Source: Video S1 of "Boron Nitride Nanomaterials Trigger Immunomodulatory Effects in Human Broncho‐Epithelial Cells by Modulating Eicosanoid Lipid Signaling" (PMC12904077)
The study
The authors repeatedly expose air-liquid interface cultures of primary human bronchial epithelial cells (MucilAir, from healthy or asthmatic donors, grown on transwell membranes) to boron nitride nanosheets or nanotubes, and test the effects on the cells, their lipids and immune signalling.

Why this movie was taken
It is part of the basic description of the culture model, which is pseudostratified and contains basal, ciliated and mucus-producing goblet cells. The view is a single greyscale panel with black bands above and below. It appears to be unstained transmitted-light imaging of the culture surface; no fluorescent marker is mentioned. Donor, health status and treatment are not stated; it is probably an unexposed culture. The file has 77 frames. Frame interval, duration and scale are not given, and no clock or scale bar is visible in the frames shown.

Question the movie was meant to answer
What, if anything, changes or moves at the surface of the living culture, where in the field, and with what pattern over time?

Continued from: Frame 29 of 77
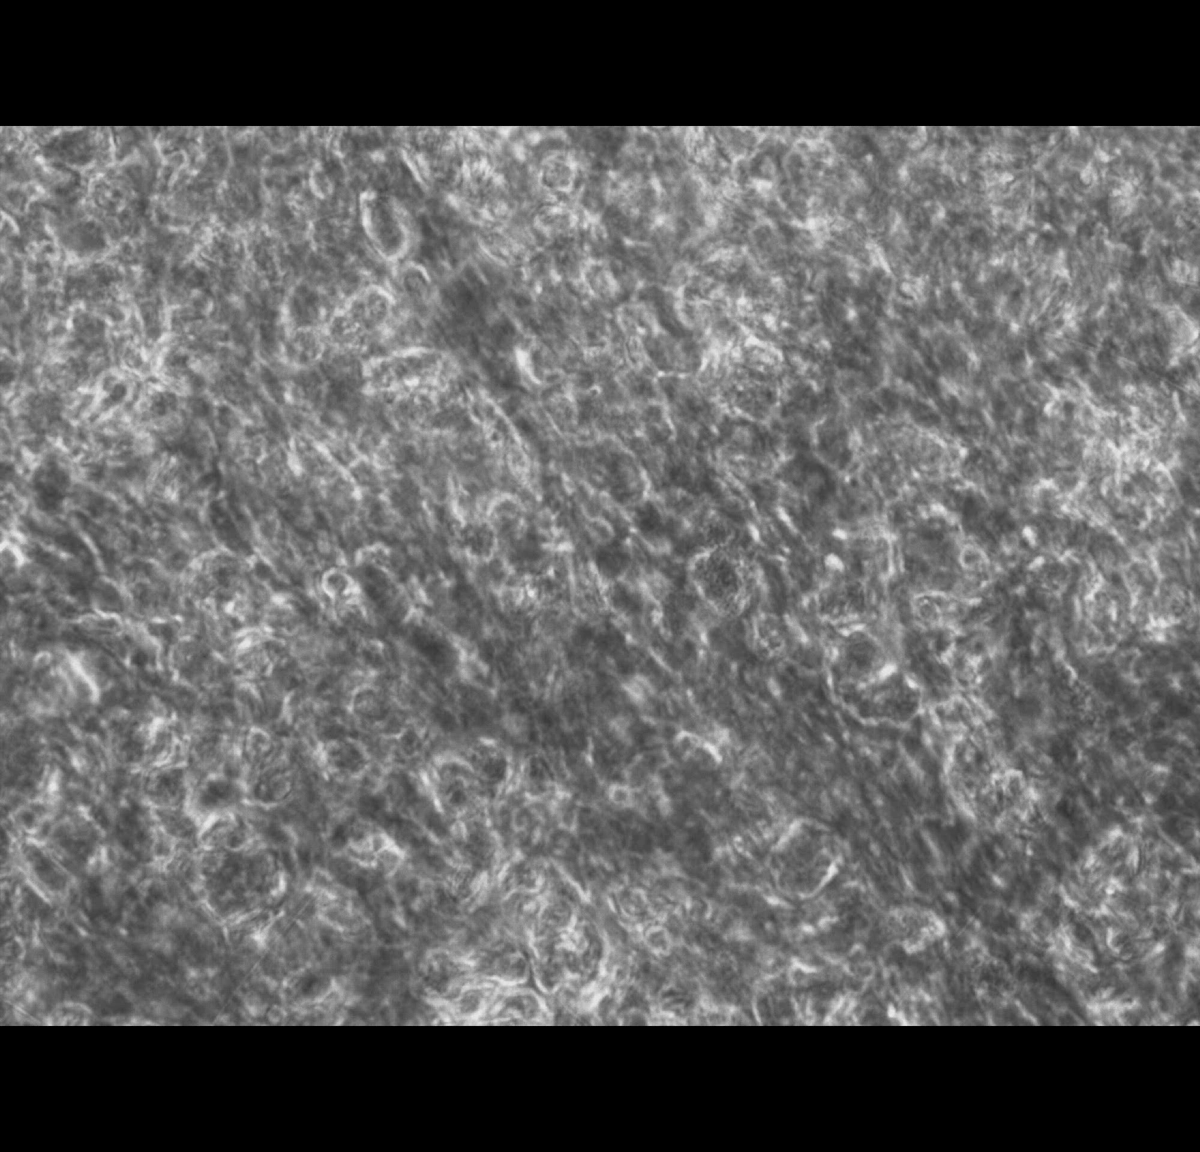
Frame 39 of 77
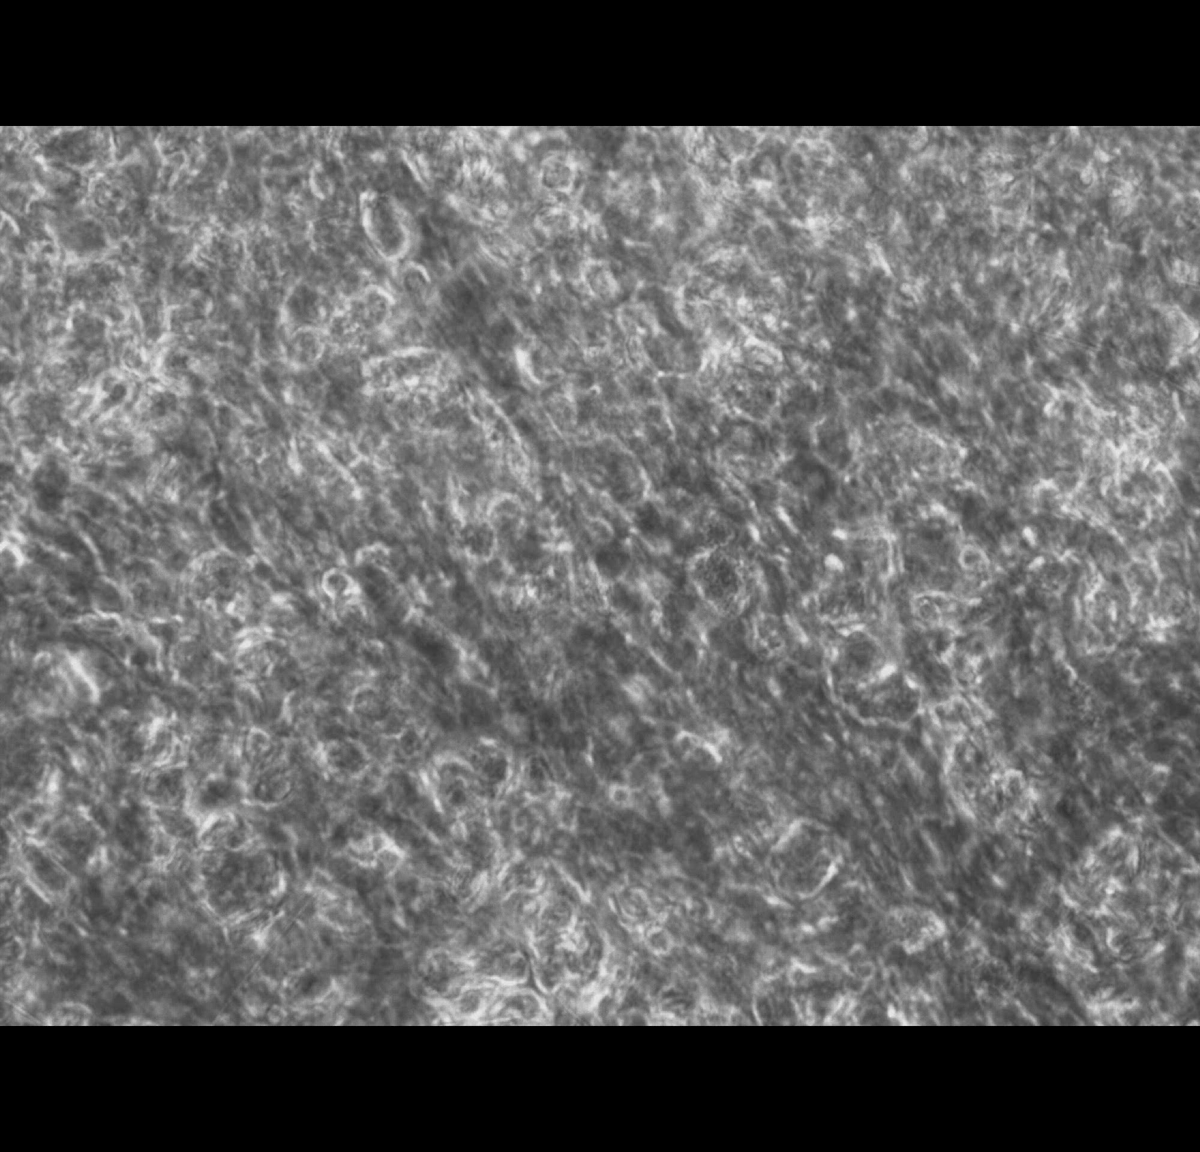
The cilia beat without visibly moving anything along. Beside the fan the tip returns at frames 31 and 36, and farther along the grain, toward the edge of the field, another patch returns at frames 29, 34 and 38, a cycle of a little over four frames. Yet the refractile bodies and cell outlines have not shifted since the start, and even the bodies that swing with the beat return to the same place.

In other reconstructed human bronchial cultures, beads moved at about 9 µm/s on average (PMC8285531), and mucus at about 200 µm/s at the edge of a rotating swirl (PMC5799192). If this movie runs near video rate, the faster flow would already have crossed many cells, but the slower one only a cell width or so. The lack of net movement therefore argues against rapid surface mucus here. The moving bodies are probably ciliary tips or tethered material, while the still ones lie in or below the cell layer, or in stuck mucus. Clear liquid could be flowing over them unseen.

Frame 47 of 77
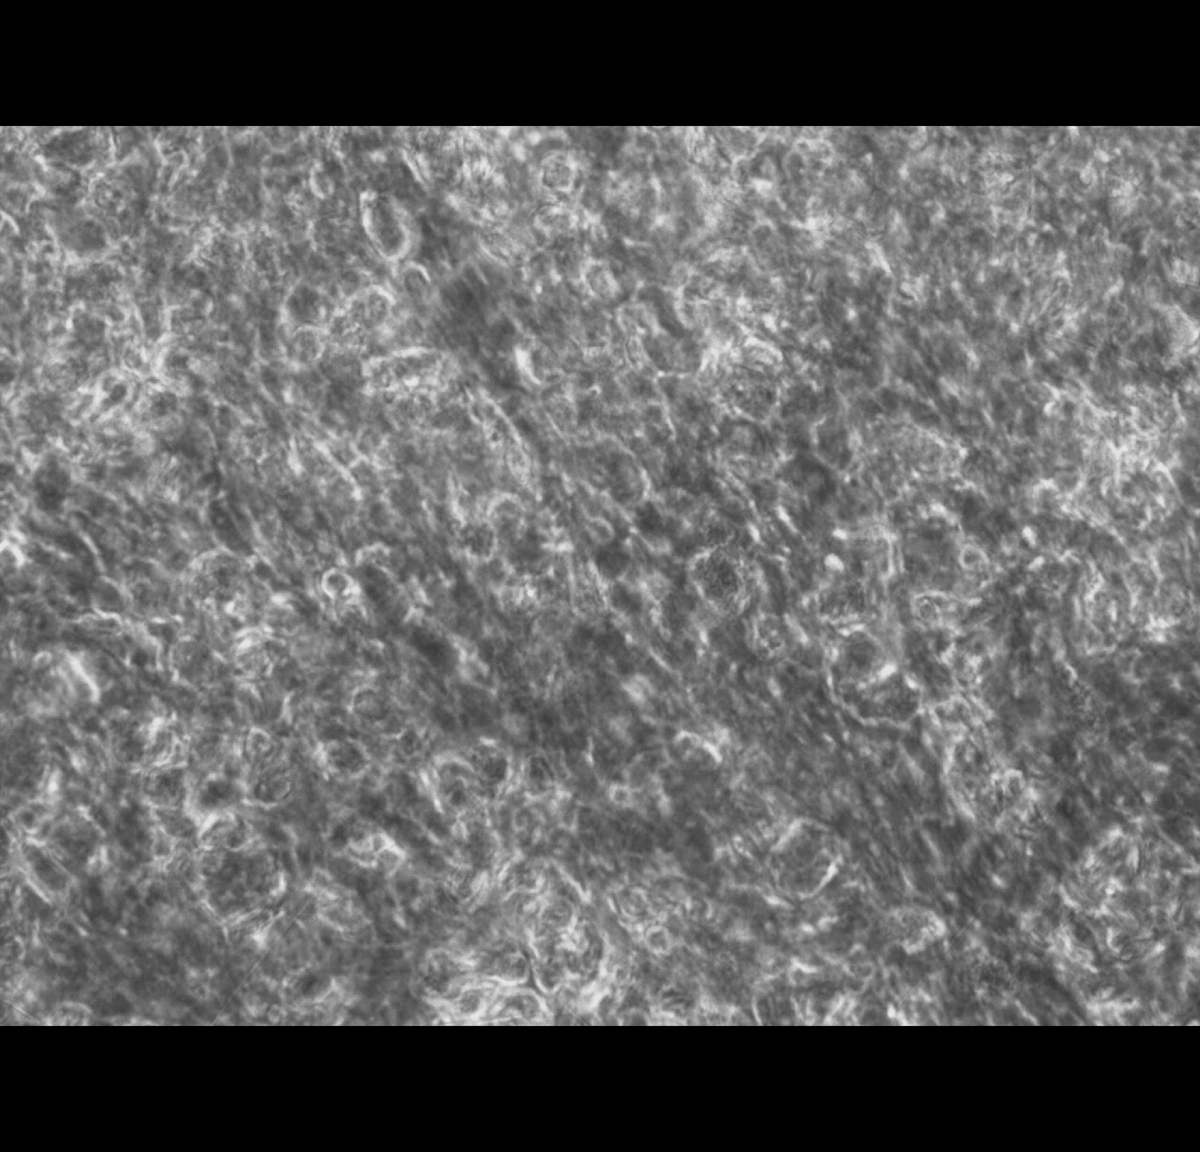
Separate groups of ciliated cells appear to share a stroke axis. Beside the fan the tip swings out at frames 41 and 46; across the culture, beyond the grain, another patch returns at frames 39, 43 and 47. At these sites, and along the grain between them, the strongest to-and-fro movement runs roughly parallel to the oblique grain. The grain may therefore be partly the texture of ciliary tufts leaning along their stroke, or strands of mucus drawn out by them. Beat direction is set by the orientation of basal bodies and, in other bronchial cultures, also by the flow the cilia create (PMC7242329).

A shared axis need not mean a shared direction: strokes along one line can push either way, and the effective stroke cannot be told from the recovery stroke here. A bright tangle at the opposite edge moves far less, so fine texture alone does not create the rhythm. The fan's lines only fluctuate about a constant angle, and nothing is carried away.

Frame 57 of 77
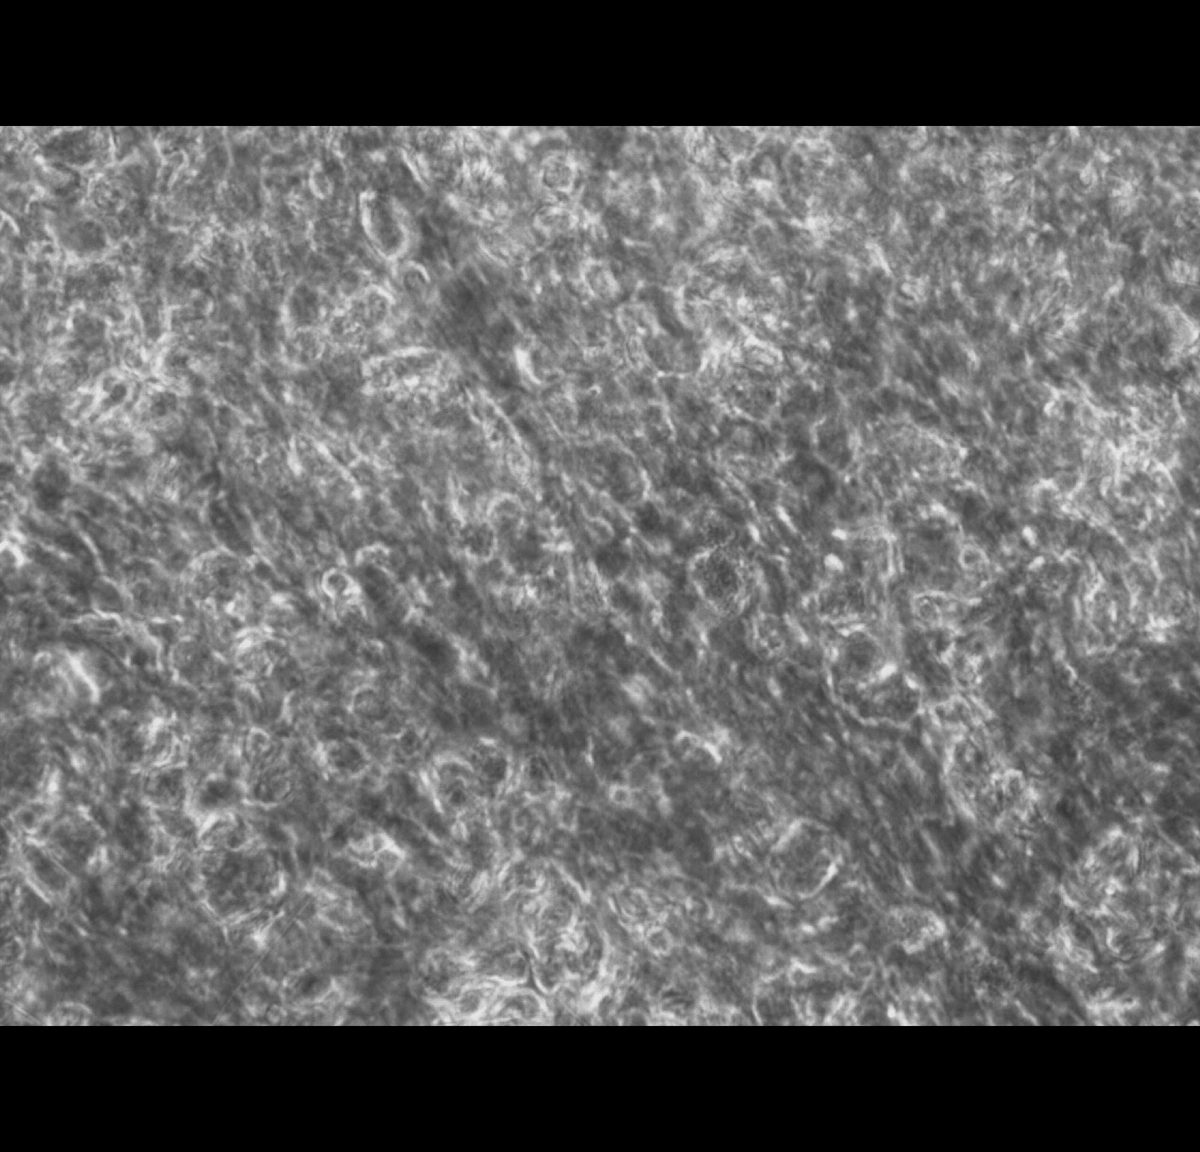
Cilia within one patch beat nearly together, with a small timing shift across it. The tip beside the fan returns at frames 52 and 57, and the bodies in the middle at frames 50, 53 and 56. In the patch at the far end of the grain, returning at about frames 47, 51 and 55, the movement so far is displaced in time by roughly a quarter of a cycle from one side to the other. A gradual shift of this kind is what short metachronal waves would produce, in which each cilium follows its neighbour through the liquid they share; slightly different rates across the patch could also contribute.

No wave crosses from one patch to the next, as their different rates would keep them from staying in step. Coordination is therefore local, spanning a few cells' width. Local order without a common timing across the tissue can still drive flow if stroke directions agree, but the refractile bodies and cell outlines stay put, so no clearance is seen.

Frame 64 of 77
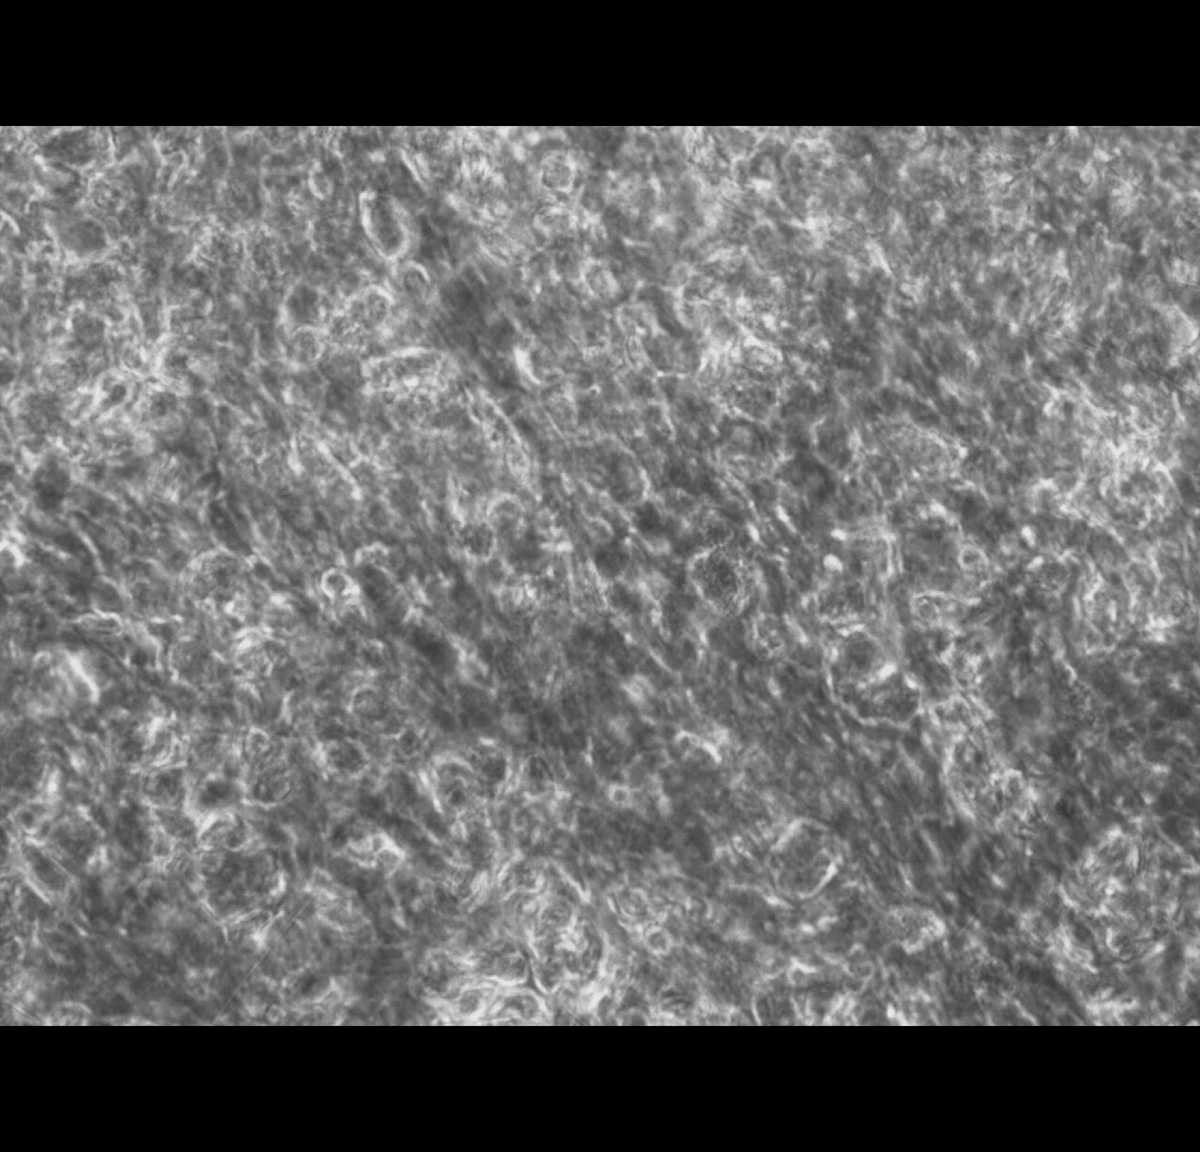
The beat is regular and does not tire. Beside the fan the tip returns at frames 57 and 62, still about five frames apart, while the middle bodies return at frames 59 and 62. Each site has kept its own interval, as expected of cilia supplied with ATP and driven by an intrinsic dynein cycle. A slight brightening of the whole field near the end does not interrupt either rhythm and is probably illumination, not a response of the cells.

The bright tip fades as the neighbouring streak appears, then returns in the earlier form: two positions of one repeated swing, or of material tethered to the cilia. The fan of lines itself takes little part. The refractile bodies below it stay fixed, and nothing is carried away. Active beating without visible clearance would fit tethered or absent surface mucus, or clear liquid that carries no marker.

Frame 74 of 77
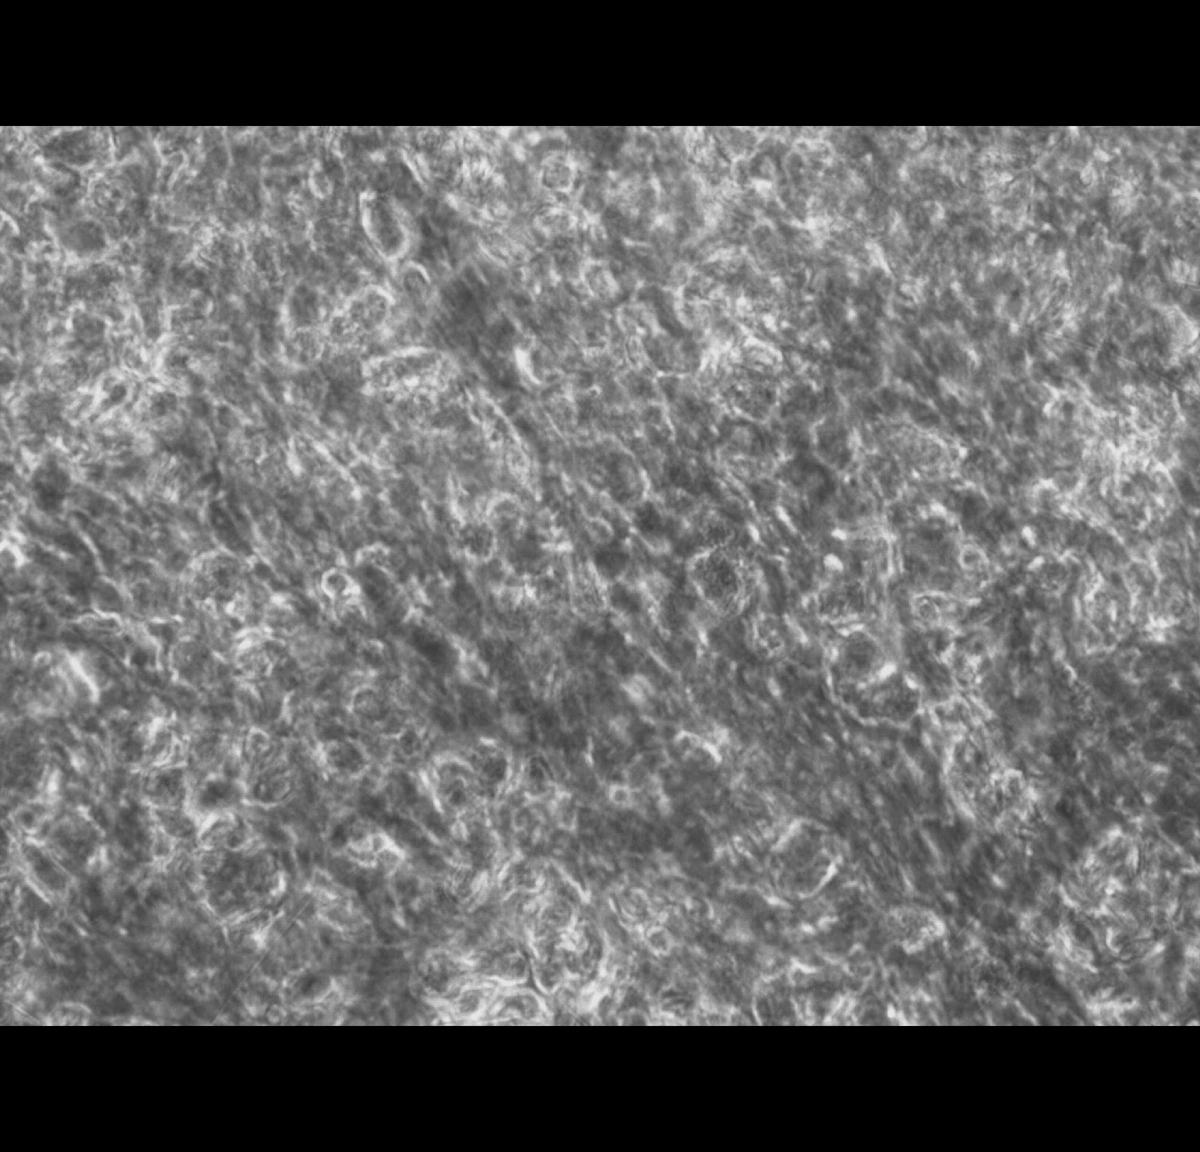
The ciliated cells beat as strongly as at the start. Beside the fan, the tip is sharpest at about frames 67 and 73, and the short streak beside it brightens at frames 70–71, between them. In the middle of the culture the bright bodies complete their cycles at frames 65, 68, 71 and 74, and the slow site on the grain reaches the same form again at about frame 70, roughly nine frames after the previous time. Movement neither spreads into the quiet areas nor fades, so the set of active sites is stable over the movie so far.

The difference between active and quiet ground probably reflects where ciliated cells lie in focus, since intermixed goblet cells have no motile cilia; without a label that remains a guess. The cell outlines and refractile bodies below the fan stay in place, which rules out refocusing of the whole culture. There is still no visible transport, despite many beat cycles.

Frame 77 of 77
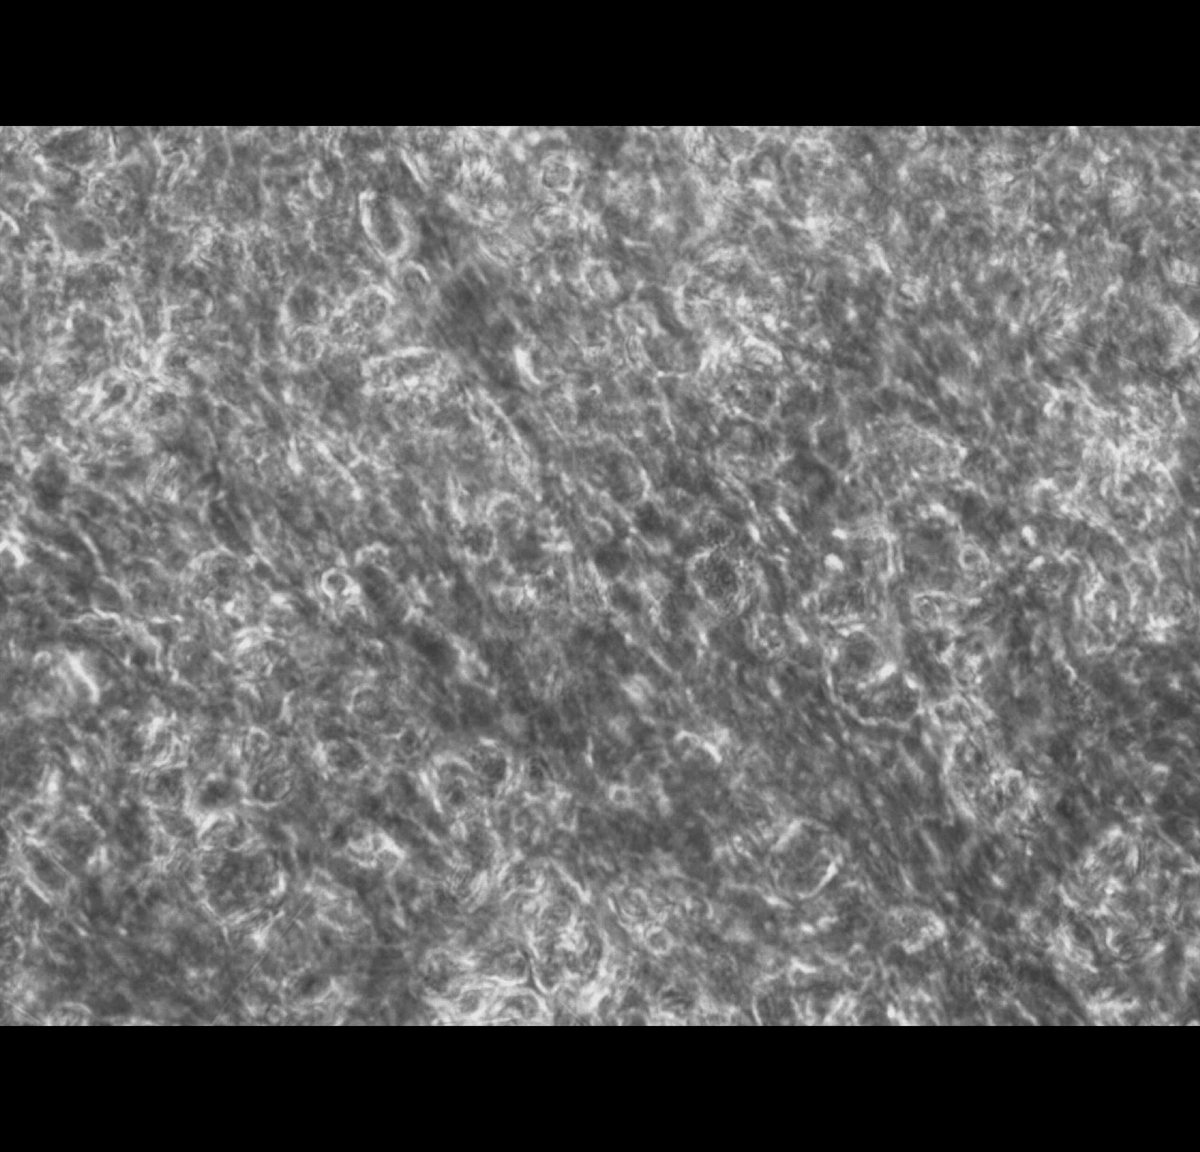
The cilia are still beating when the movie ends. The bodies in the middle complete one more cycle of about three frames, while beside the fan the short streak brightens at frames 75–76 and the tip is on its way back at frame 77. The fan's lines keep the angle they had, so the tuft beside them moves, not the fan.

The epithelium has kept its cells in place throughout, with active patches working at their own steady rates over still ground. This is a living, ciliated surface whose strokes are locally coordinated but not synchronised across the field. No material is carried along: mucus may be tethered, thin or unmarked, or strokes in different patches may oppose one another. The movie gives each site's beat in frames, but not in hertz, and cannot show whether out-of-focus areas carry cilia.

